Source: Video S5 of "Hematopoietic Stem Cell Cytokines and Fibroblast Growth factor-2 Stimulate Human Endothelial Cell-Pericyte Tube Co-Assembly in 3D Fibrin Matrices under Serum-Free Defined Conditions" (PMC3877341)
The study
The authors culture human endothelial cells (umbilical vein, HUVEC) with human brain vascular pericytes in 3D fibrin gels in serum-free defined medium. They test how added growth factors and pericytes affect the behaviour of the endothelial cells.

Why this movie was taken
It belongs to the surface-seeding (invasion) assay. Pericytes labelled with mCherry (red) were mixed into the fibrin together with hematopoietic stem cell cytokines and FGF-2. Endothelial cells carrying membrane-targeted AcGFP (green), pre-treated overnight with VEGF and FGF-2, were then seeded on top of the set gel. One field of live widefield fluorescence, both colours overlaid, with black side borders. The caption gives 24-48 h of culture, played at 12 frames/s. No clock or scale bar is printed; the frame interval, scale and viewing direction are not stated for this movie. Blurred cells may be out of focus in the thick gel.

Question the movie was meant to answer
What do the green endothelial cells and the red pericytes each do over time, and how are their positions and movements related, if at all?

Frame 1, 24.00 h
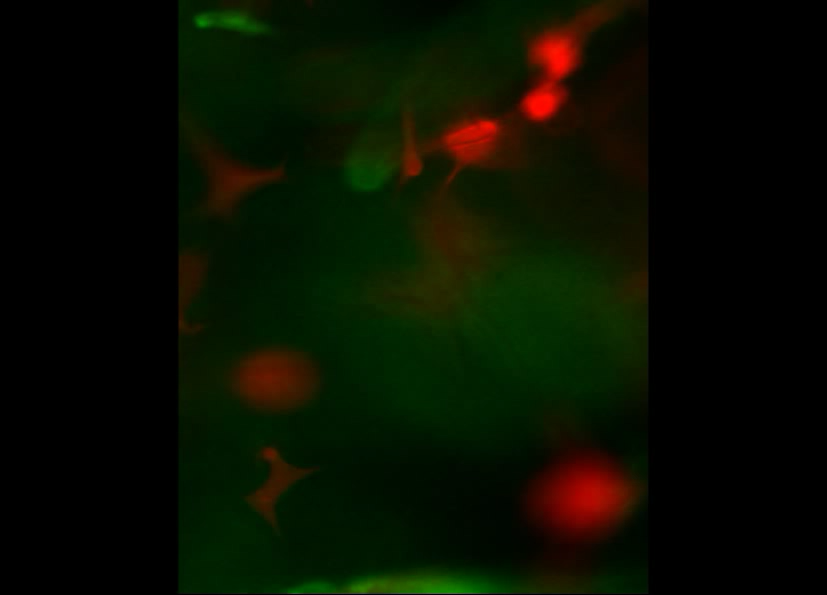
The system is a two-cell model of capillary assembly. mCherry pericytes are dispersed through fibrin, and AcGFP-membrane endothelial cells seeded on top can invade it. In related 3D cultures, invading endothelial cells use membrane-type metalloproteinases to clear matrix, and they join into sprouts that hollow into tubes. They also release PDGF-BB and HB-EGF, which draw pericytes onto the outer tube wall, where the two cell types jointly build basement membrane. Here the cytokines and FGF-2 in the gel, with VEGF and FGF-2 priming, should favour invasion. The movie can then test whether pericytes follow endothelial cells, lead them or move independently.

At 24 h, the pericytes are already adhering to and probing the fibrin: several are stellate or extend tapered processes, and three strongly labelled cells form a loose chain. Others look rounded, but defocus may hide their processes. The endothelial population is mostly out of focus, with an elongated cell or sprout segment near one corner, a larger structure at the opposite edge and a rounded profile beside a small, spindly pericyte. That pairing could be early association or overlap at different depths. I see no clear pericyte-coated tube, so recruitment, if it occurs here, is not yet evident.

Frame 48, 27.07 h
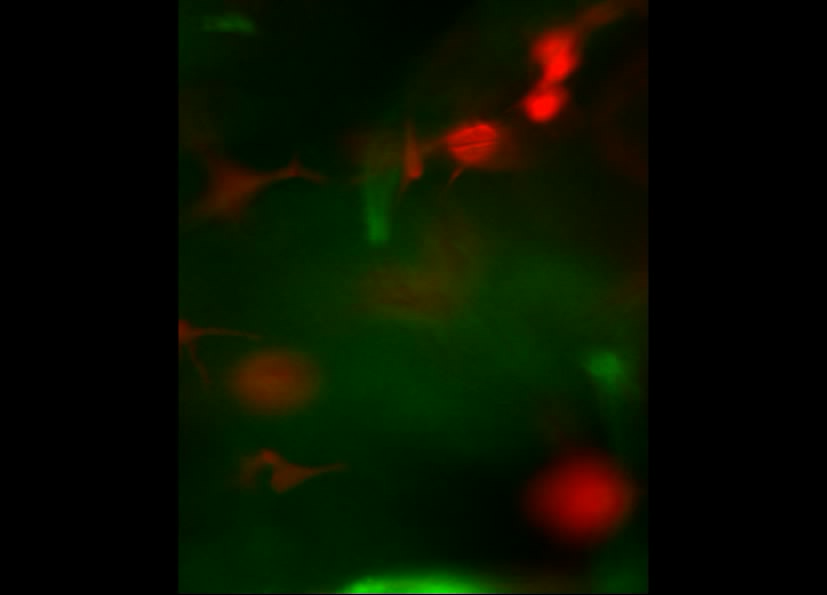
Endothelial cells are now invading actively, while pericytes probe the matrix largely in place. The rounded endothelial profile beside the spindly pericyte held its shape until about 25 h, then sent out a blunt protrusion that lengthened steadily into a column, its membrane signal strongest at the tip as the rounded part faded. This fits a sprout tip advancing, probably by actin-driven protrusion with membrane-type metalloproteinase clearing fibrin, though the cell moving through focus could contribute. A second endothelial tip enters near the large defocused pericyte and advances in nearly the opposite direction, so no shared heading is evident.

The pericytes remodel their arms: one stellate cell lengthens a process toward the first sprout, a cell at the edge extends two thin processes, and another withdraws lower arms while extending a sideways one. The bright chain stays put. The spindly neighbour extends a short process alongside the sprout but its body does not follow, so the endothelial advance is not being matched by pericyte migration here yet.

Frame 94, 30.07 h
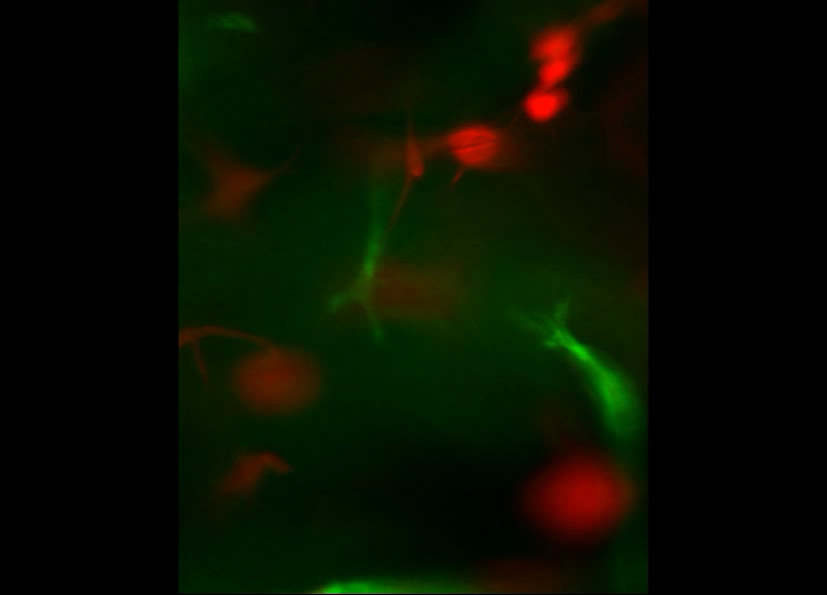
The endothelial cells have become branched, exploring sprout tips. The first sprout lengthens and thins, then from about 29 h its blunt end splits into two diverging processes beside the blurred central pericyte. The second turns obliquely toward the middle of the field and by 29.5 h bears several fine protrusions. Such forking probably reflects Cdc42- and Rac-driven actin protrusions testing fibrin before one is stabilised. Behind the second tip, a thick membrane-labelled portion slides past the large rounded pericyte and gathers nearer the front by 30 h, suggesting that the cell body is following its leading processes.

That pericyte does not follow, but the central one reshapes: its crescent loses the upper lobe and becomes a compact block across the first sprout's path. The spindly pericyte lengthens its process steadily toward and beside the first sprout's stalk, trailing the endothelial tip, and the edge pericyte reaches over the blurred round cell. The stellate cell withdraws the arm it had extended toward the sprout. Pericyte probing is therefore not consistently directed at endothelium, and endothelial cells move without a pericyte leading them. The upper cell of the bright chain pinches into two lobes; division and reshaping both remain possible.

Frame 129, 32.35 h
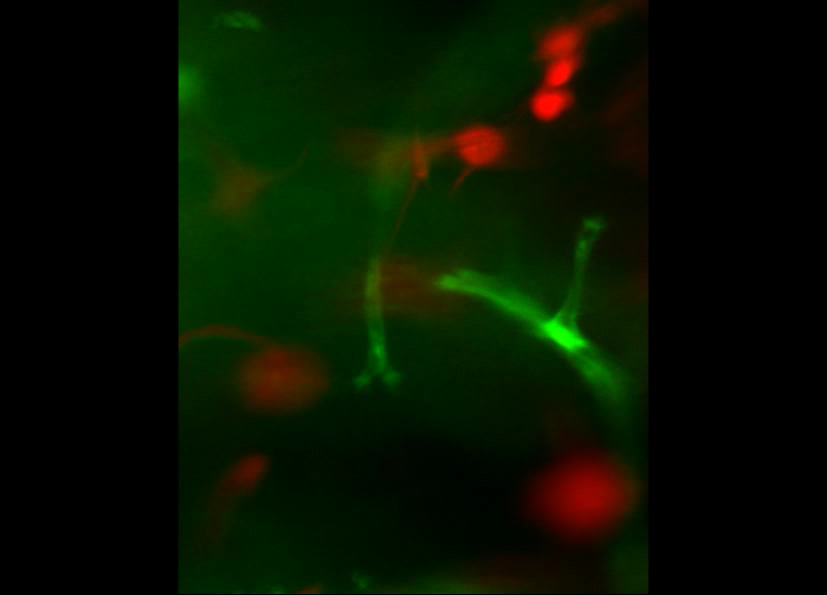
The endothelial sprouts are now choosing among their exploratory branches. In the first, the sideways process shrinks and is gone by 32.35 h, while the downward one becomes the main axis and forks again into two knobbed tips. The second sprout withdraws a short side process but keeps two: one lengthens away from the main axis with a blunt tip, while the other starts as a thin extension toward the blurred central pericyte and thickens from about 31.5 h. Membrane signal concentrates at their junction, probably marking the cell body arriving or folded membrane there. Stabilised protrusions probably widen as matrix is cleared and cytoplasm moves in; no lumen is evident.

Pericytes are beginning to use the same ground. The spindly pericyte's process now reaches the first stalk and runs along it through the central pericyte's blur, well behind the endothelial tip, although its body has not moved. The edge pericyte loses its lower arm and its signal builds over the blurred round cell, with a new point on the far side, so its contents are shifting inward. A third withdraws its sideways arm and becomes tapered. Endothelial cells still lead, but a pericyte process is following one of them.

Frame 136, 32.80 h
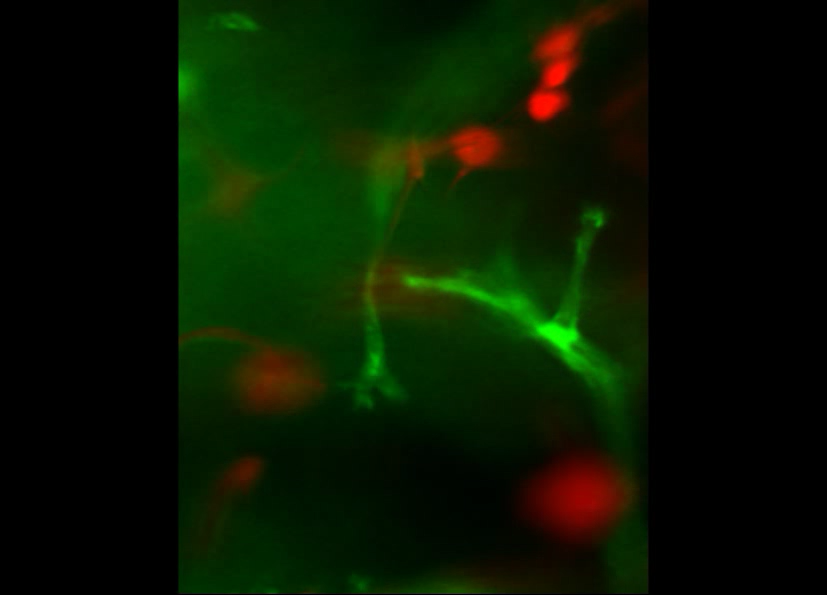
The endothelial cells keep extending, and the two sprouts are now converging. The second sprout's leading branch lengthens and narrows across the blurred central pericyte, roughly halving its apparent gap to the first sprout's stalk. It may be heading for a connection, but no contact is visible and the two may lie at different depths. Behind this tip, a faint, broad protrusion appears on the upper flank from about 32.6 h, while the oblique side branch advances slightly and its end becomes ruffled. The ring-like outline there is more likely folded membrane than a lumen.

The first sprout's two knobs break into several short, uneven fingers, so its tip is still sampling fibrin. Its stalk thins while signal increases farther back, possibly membrane and cytoplasm redistributing, though a focus change could contribute.

The spindly pericyte's fine process follows the thinning stalk past the central pericyte, ending well short of the endothelial fingers. Contact is likely along this shared path but not resolved. Its body stays at its original site, and the other pericytes show little beyond the shift shared by the whole field.

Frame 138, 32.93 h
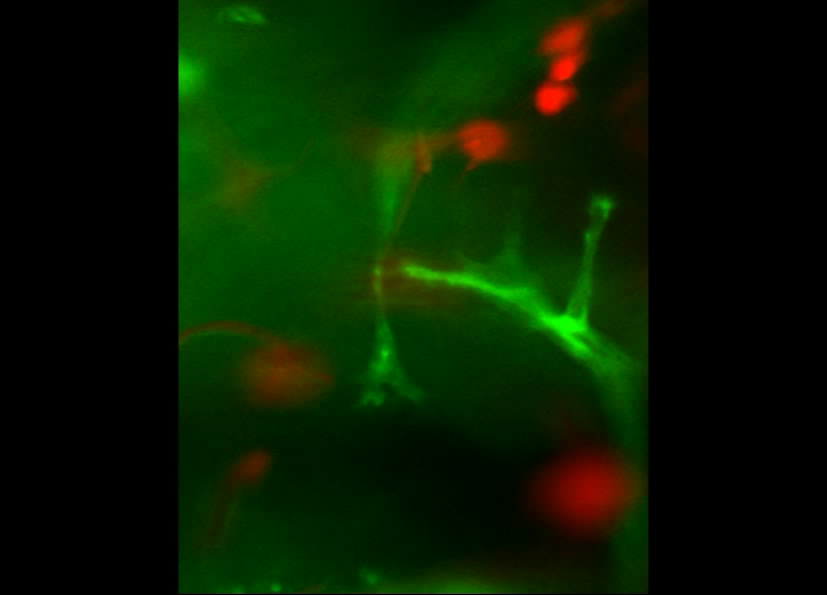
The second endothelial sprout closes further on the first. Once the drift shared by the whole field is discounted, its leading tip advances across the blurred central pericyte and narrows the remaining gap to the first stalk by roughly a quarter from one distinct image to the next, about 11 minutes. A very faint strand may now bridge that gap, ending at a small membrane-bright spot on the stalk. This could be a filopodium making first contact, as precedes sprout fusion in other systems, but it is near background and the two may differ in depth.

The sprout is also still growing elsewhere: its oblique side branch lengthens slightly, and the broad flank protrusion sharpens into a taller point. The first sprout's fingers splay, with the one nearer the second sprout extending most, while its stalk stays thin, consistent with continued tip pulling and sampling.

Pericyte bodies show only the shared drift. The spindly cell's process already runs along the first stalk past the possible meeting site and gains slightly, but nothing shows that it guides the approach.

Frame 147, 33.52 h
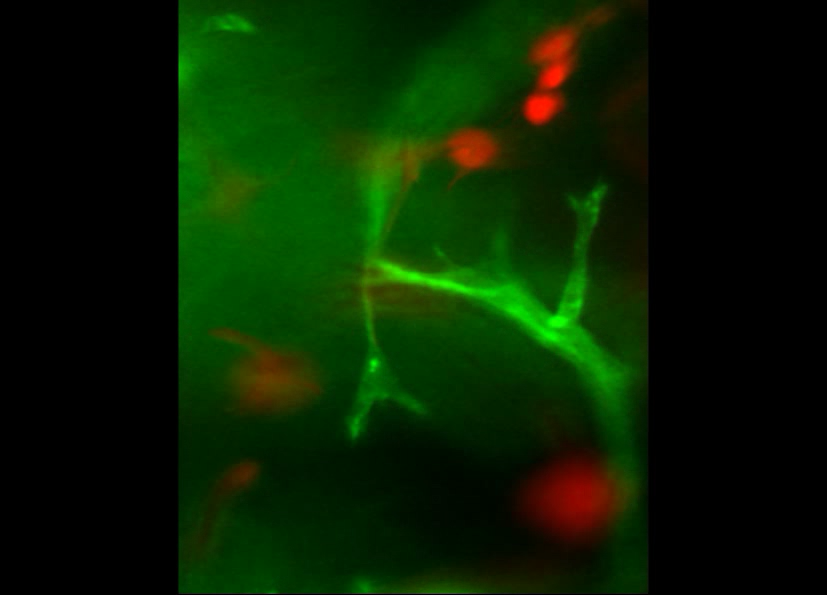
The two endothelial sprouts now appear to meet. The second sprout's leading tip makes little net headway until about 33.26 h, then in one imaging step spreads into a small fork that reaches the first stalk. By 33.52 h the fork has consolidated into a thick, membrane-bright wedge against it. A likely sequence is filopodial contact, VE-cadherin adhesion, then filling of the bridge. The wedge persists despite drift, which favours contact over chance overlap, but widefield cannot exclude a depth difference, and nothing shows fusion or a shared lumen.

Tip exploration continues elsewhere. The first sprout resolves its fingers into two arms, the one facing away from the second sprout lengthening most. The oblique branch's end forks, and a fine filopodium grows from the second sprout's flank. Membrane signal spreads out of the bright branch junction along the trunk.

Pericytes are moving too. The spindly cell's process does not stop at the meeting site but extends along the first stalk below it, behind the endothelial fork. The edge pericyte lets go of the field edge and draws its long trailing process in over the blurred round cell, completing a forward shift of that cell. No pericyte body heads for the new contact.

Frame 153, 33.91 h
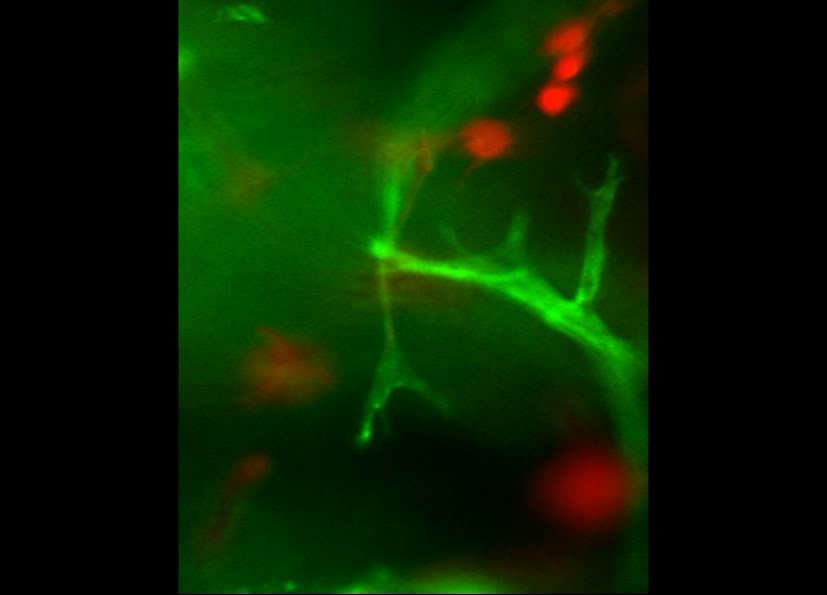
The endothelial meeting point is holding and being remodelled. Relative to the drift of the whole field, the second sprout's tip moves slightly farther across the first stalk, and by 33.91 h its end gathers into a compact, membrane-bright knob straddling it. Membrane folding or wrapping at a cell-cell contact would explain this and strengthens the case for adhesion, but a tip crossing over the stalk at another depth would look similar.

Attachment has not stopped exploration. The flank protrusion becomes a distinct finger, partly perhaps by coming into focus, and the oblique branch advances while its bright basal patch disperses into the trunk. The first sprout's downward arm lengthens and narrows as the membrane-bright spot at its fork disappears, so material may be redistributing toward its leading tip.

The spindly pericyte's process advances down the first stalk to just behind the sprout's triangular fork, gaining a slightly swollen tip, so it tracks the endothelium at a distance while its body stays behind. The edge pericyte draws in most of its remaining tail and gathers over the blurred round cell, as a migrating cell does when its rear follows its body.

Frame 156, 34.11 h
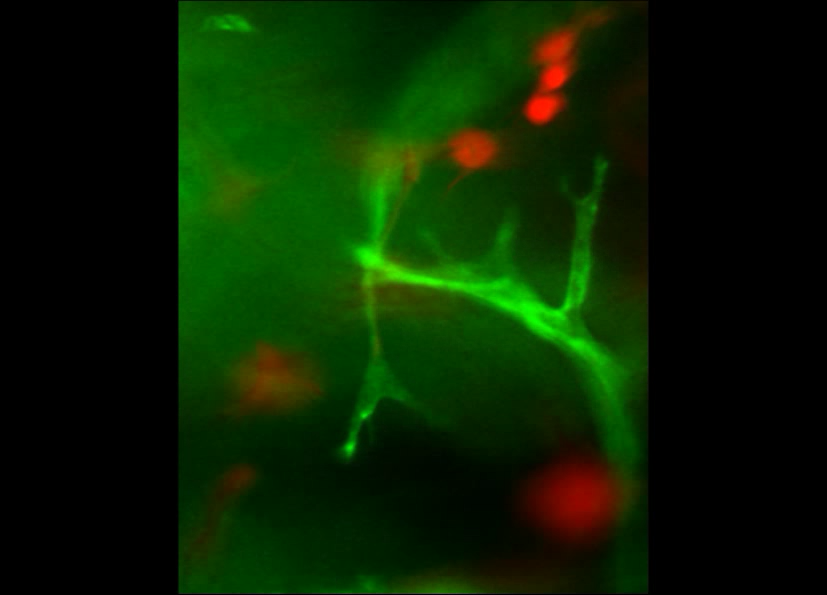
The endothelial contact persists while the second sprout keeps probing elsewhere. Over about 12 minutes, after subtracting the field's common drift, its membrane-bright end stays on the first stalk and draws out slightly past it into a blunter, less compact point. That the two keep moving together supports adhesion, but a tip continuing over the stalk at another depth is not ruled out, and no shared lumen is visible.

Meanwhile the oblique branch lengthens modestly, mainly through one slender arm of its fork, and the flank finger and fine filopodium also extend a little. Arrival at the first sprout has therefore not visibly quieted the rest of this one, probably because local actin protrusion continues. The first sprout's downward arm barely gains, while its faint sideways arm may extend slightly.

The spindly pericyte's process keeps its place along the first stalk, its swollen tip edging forward behind the endothelial fork, without its body moving. The edge pericyte absorbs the last of its tail over the blurred round cell. One pericyte is thus associated with endothelium through a process, but no body has yet been drawn to it.

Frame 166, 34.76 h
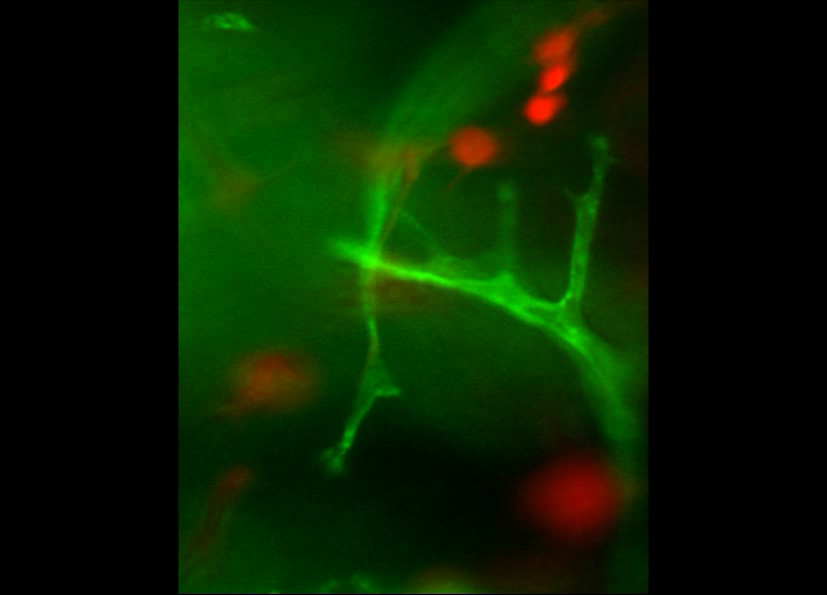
The second endothelial sprout grows past the first stalk instead of stopping there. From about 34.4 h its compact end draws out into a tapered, slightly split tip well beyond the crossing. This weakens my earlier reading of a stable end-to-side junction: the tip may be gliding along the stalk with transient adhesion, or passing at another depth, and fusion is not supported.

The same sprout extends its flank finger, which gains a knobbed end, and its oblique branch, whose end splays. Its fine filopodium lengthens into a straight strand ending at the spindly pericyte's process where that lies beside the first stalk, so contact with either cell is possible but unproven.

The first sprout again selects one arm. Its faint sideways arm retracts abruptly between about 34.3 and 34.4 h to a blunt, membrane-bright stub, probably as actin support or matrix adhesion fails, while the downward arm advances and its tip splays.

As that arm advances, the spindly pericyte's process lengthens along the shaft behind it, so a pericyte is tracking the endothelial path while its body stays put. Over the blurred round cell, the edge pericyte gathers up and begins to point a new process back outward.

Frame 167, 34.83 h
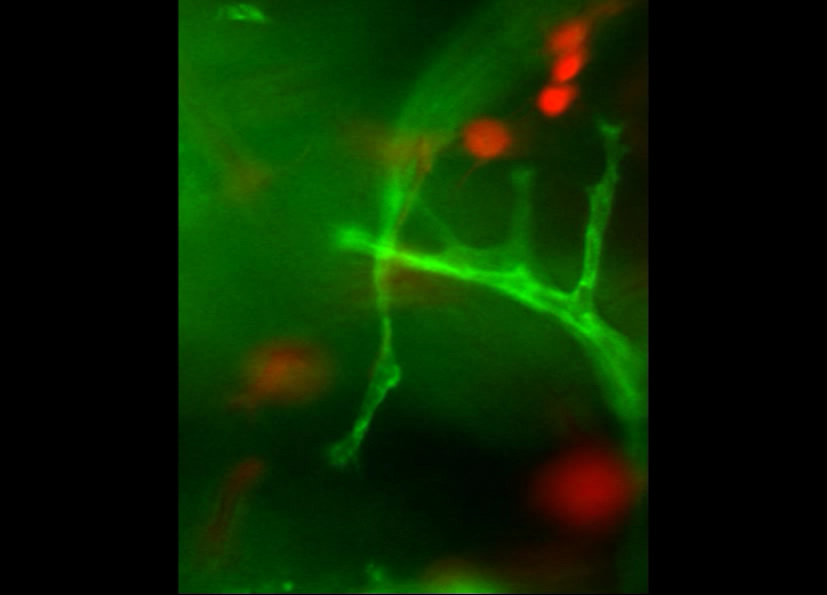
The endothelial sprouts are consolidating the branches they keep and clearing the ones they abandon. Relative to the field's common shift, the first sprout's blunt stub is drawn in from one distinct image to the next, about 11 minutes, leaving a small, rounded, membrane-bright fold on the shaft. This completes the sideways arm's retraction, probably through actomyosin contraction with excess membrane folding or being taken up. The downward tip gains only slightly.

The second sprout shows the same selection: its oblique branch loses most of a small side spur while its end advances a little and flares. The flank finger also lengthens slightly, its knob spreading into a flat, T-shaped end, as if probing fibrin in two directions. A thin membrane sheet looks more continuous between this finger and the fine filopodium, though focus may contribute. Past the first stalk, the leading tip rounds into a blunt knob with little net advance, so it may be pausing.

Pericyte bodies move only with the field. The spindly cell's process, still lying along the first shaft, reaches slightly farther behind the tip, so this endothelial pruning has no clear pericyte counterpart.

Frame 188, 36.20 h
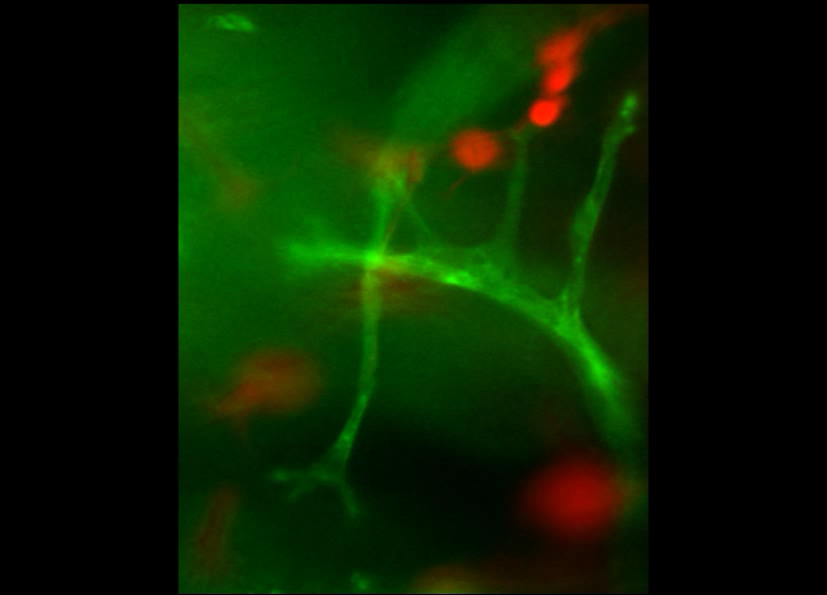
The endothelial sprouts advance at several tips at once, and one now reaches pericyte territory. After subtracting common drift, the second sprout's flank finger narrows and creeps until about 35.7 h, then surges by 36.0 h into the gap between the rounded pericyte and the lowest cell of the bright chain. Its tip briefly flares there beside a thin process, now clearer, from that chain cell. The endothelial cell approached pericytes that stayed put; contact, adhesion or a pericyte-derived cue is possible but unproven.

The oblique branch lengthens while a spindle-shaped swelling develops along its shaft, perhaps cytoplasm or a nucleus entering. The first sprout absorbs its membrane fold by about 35.5 h and then forks into two long, diverging arms. Beyond the crossing, the second sprout's leading tip advances again after 35.7 h but dims and blurs, favouring passage to another depth over fusion.

Pericyte material now gathers at the endothelial crossing: a compact mCherry spot condenses there from about 35.5 h, out of the central pericyte's blur and on the line of the spindly cell's process. Either cell could be moving in, or the central one may be coming into focus. The edge pericyte sends two short processes outward from over the blurred round cell.

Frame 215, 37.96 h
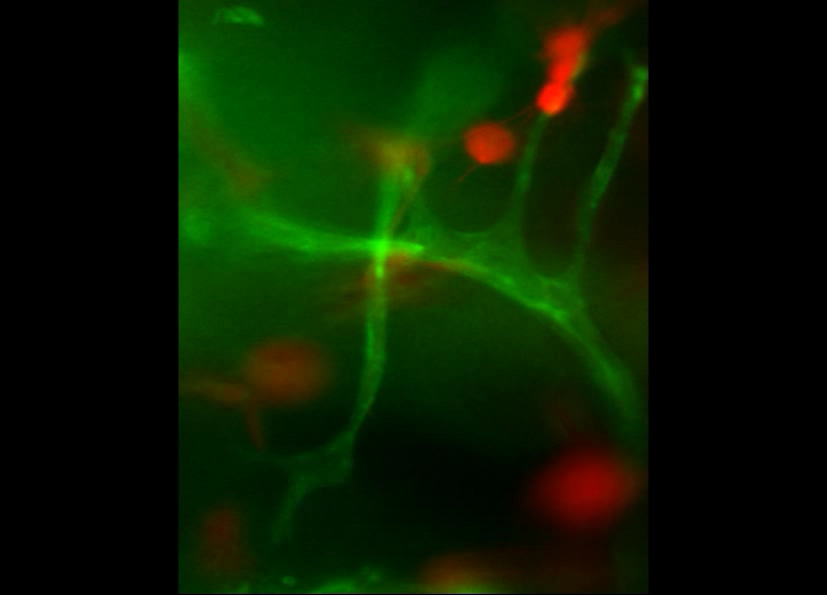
An endothelial cell now reaches pericytes that stay put, while another pericyte starts along the endothelial trunk. After subtracting common drift, the second sprout's flank finger shifts from the gap onto the lowest chain pericyte, appearing to meet it by about 37.4 h. Endothelial signal then lines the chain's far side, so the finger may be gliding along the pericytes, though depth is unresolved.

From about 36.7 h the compact mCherry mass at the crossing extends an arm along the second trunk, its tip advancing steadily toward the branches. A moving tip indicates growth along endothelium, although thinning membrane may sharpen it. Fine strands between the rounded and chain cells also sharpen, and the edge pericyte moves back outward from the blurred round cell, one long process leading and another pointing toward the first sprout's side arm.

The trunk's bright membrane gathers at the crossing into a sharp-ended wedge, perhaps a leading cell's rear being pulled forward. Its tip travels much farther and looks clearer, weakening my depth argument, though fusion remains unsupported. The fine filopodium gives way to a web-like sheet. The first sprout drops one arm by about 37.7 h while another lengthens.

